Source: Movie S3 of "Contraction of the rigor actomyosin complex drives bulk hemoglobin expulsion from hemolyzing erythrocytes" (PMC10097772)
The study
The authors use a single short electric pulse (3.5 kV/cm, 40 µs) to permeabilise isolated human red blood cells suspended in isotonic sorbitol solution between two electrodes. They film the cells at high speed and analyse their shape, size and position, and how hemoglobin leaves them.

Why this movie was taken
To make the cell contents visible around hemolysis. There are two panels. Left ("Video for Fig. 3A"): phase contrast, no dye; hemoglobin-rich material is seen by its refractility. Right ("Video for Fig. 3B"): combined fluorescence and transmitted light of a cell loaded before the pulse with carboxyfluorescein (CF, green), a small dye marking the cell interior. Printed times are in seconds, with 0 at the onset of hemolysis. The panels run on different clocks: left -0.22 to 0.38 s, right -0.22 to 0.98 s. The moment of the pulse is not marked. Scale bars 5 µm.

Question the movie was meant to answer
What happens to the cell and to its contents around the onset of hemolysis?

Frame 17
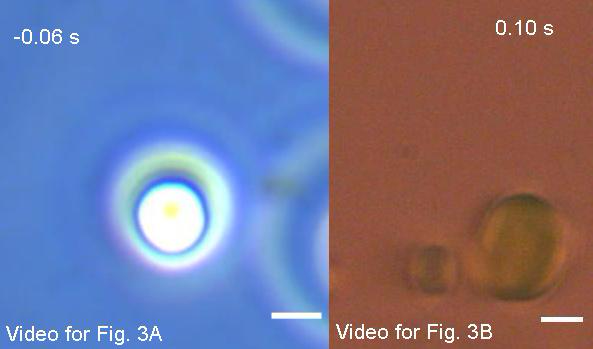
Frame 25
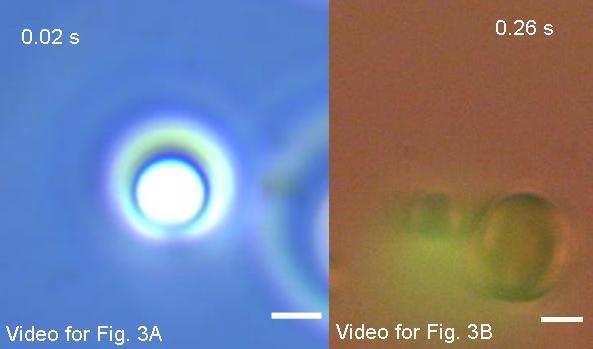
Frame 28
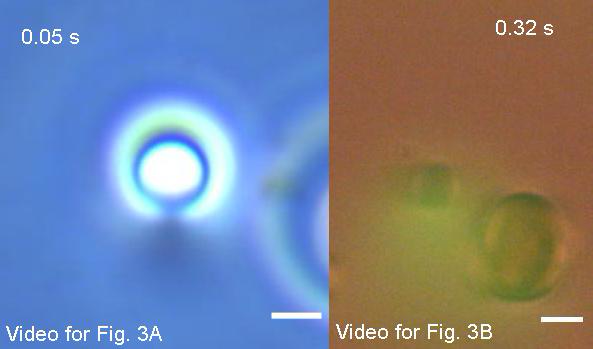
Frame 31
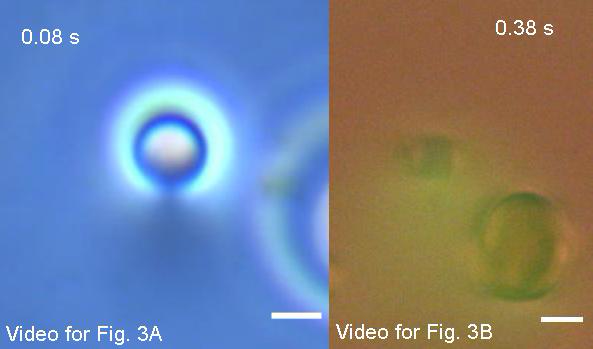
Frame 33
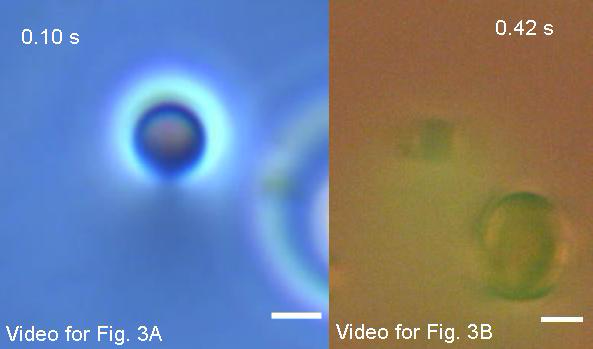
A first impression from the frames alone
Motion begins before hemoglobin or a dye plume is visible. Frames: the phase-contrast cell begins to move about 0.04 s before its printed zero, is displaced by 0.00 s, and shows a notch only at 0.01-0.02 s and a dark plume from 0.03 s. The CF cell also shifts slightly before its clear plume. Inference: something that the contrast does not report leaves or acts first, such as small ions, sorbitol-rich fluid through a small hole, or an outside flow. Hemoglobin escape may therefore be a second stage, after a small-solute leak.

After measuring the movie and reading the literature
Bursting red cells move before their plume shows
In both of the two filmed red blood cells, forward motion began about 40-60 milliseconds before a clear jet of contents could be seen behind the cell, but what pushes the cell in that interval is untested, and the paper already describes slow motion driven by a hemoglobin-free jet before bursting.

What cannot be settled comes first: nothing in these movies measures what leaves the cell while it first moves. A test with ions, a small dye and hemoglobin in one cell, at higher speed, is missing. The other three movies are too slow or show no plume.

The observation holds in 2 of 2 cells. In the phase-contrast cell, steady forward motion starts at frame 19 (-0.04 s), above its earlier wobble. The front advances at about 20-32 µm/s for five frames, then 54-65 µm/s from frame 24, when the rear halo notches. The space behind darkens from frames 25-26. In the CF cell, motion starts at frame 19 at about 19 µm/s for two 20 ms frames while its neighbour stays put; a localised plume appears at frame 21. The interval is about 40-60 ms.

The interpretation is weaker. 'Before printed zero' means little: the zero is chosen by the authors, and on the right it falls about 140 ms before motion. The left cell's contrast is not silent either: the yellow spot in its centre fades before the notch. That change is marginal at frame 20, because the earlier baseline drifts, and clear by frames 21-23. It may be loss of cytosol, rounding or axial shift.

A small-solute-first stage predicts early CF, since CF is small, yet its plume also lags. Against a clean lag, faint diffuse green appears at frame 18, one frame before motion, but is brightest away from the cell. Dye in the first two moving frames is one third to one half of what displacement predicts after one background correction, almost none after another, and near-proportional at frame 19 without correction over a wide area. A detection limit therefore remains a live contributor.

Outside flow is unlikely but not fully excluded on the left: another cell departs at frame 20, and the near neighbour shifts 2-3 px, later and much less than the lysing cell.

The simplest account is a hole widening over tens of milliseconds, a weak jet first and a visible plume later. The source paper, the only paper opened, already proposes slow motion driven by cytosol 'except for hemoglobin' through a pre-hemolytic hole that then expands. Its Fig. 3 shows both cells displaced at 0 ms without a clear plume, and Fig. S2E labels 'prehemolytic motion'. What is left is a timing detail from two cells.

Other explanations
(1) Strict two-stage release within this interval, small solutes then hemoglobin: about 15%. The decisive test (small dye and hemoglobin in the same cell) cannot be run on this movie. For: no plume darkening for five moving frames. Against: CF is itself small and its plume lags too.
(2) Pure detection limit, cytosol including hemoglobin leaving from the first motion: about 10% as the whole explanation, and likely a contributor. For: bright halo hides weak darkening; uncorrected wide-area dye is near-proportional to displacement at frame 19; Fig. 3B at 0 ms has a trace of green at the rear. Against: background-corrected dye is only one third to one half of proportional.
(3) Outside flow or a neighbour's jet: about 5%. For: the upper-right cell departs at frame 20 (arc 51, 45, 34, 18, 6 px at 19-23) and the near neighbour's spot shifts about 2.5-3 px by frames 23-24. Against: that shift is a fraction of the lysing cell's 12 px and comes later; the CF neighbour is still.
(4) Tracking or shape artefact: about 5%. Core rounding contributes, but front edge, front template and CF red and green channels agree.
The clock: 'before printed zero' alone means little, since zero is the authors' choice.

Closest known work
PMC10097772 (the source; the only paper opened): same cells and the same explanation (pre-hemolytic hole, hemoglobin-free cytosol jet, then hole expansion); it gives 1-2 µm/s over seconds and does not time motion against plume. What is left as new is only the timing: about 40-60 ms at roughly 20-30 µm/s before a clear plume, in 2 cells. Marsden 1981, Zade-Oppen 1998 and Baumann 1999 on jet-propelled lysing red cells are known only as cited in the source. PMC4197780 (swell-burst cycles of vesicles) and PMC8778525 (HlyA swelling and hemolysis) were seen only as search abstracts, not opened. Searches in checks found no paper timing motion against hemoglobin escape; older work outside PMC was not searched.

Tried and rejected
First CF tracking box was placed too low, redone in a check. 'Dye appears with or before motion' (green rise at frame 18) not accepted, because the glow is centred away from the cell and also at the top of the frame; it is not excluded that some comes from this cell. Raw wide-area dye proportional to displacement: weakened by background removal, but the result depends on which background is used. Uniform flow rejected from neighbours. S4 onsets judged unreliable. Checks failed and gave no data. Earlier statement of a 160-180 ms clock offset corrected to about 140 ms (motion) and 180 ms (plume).

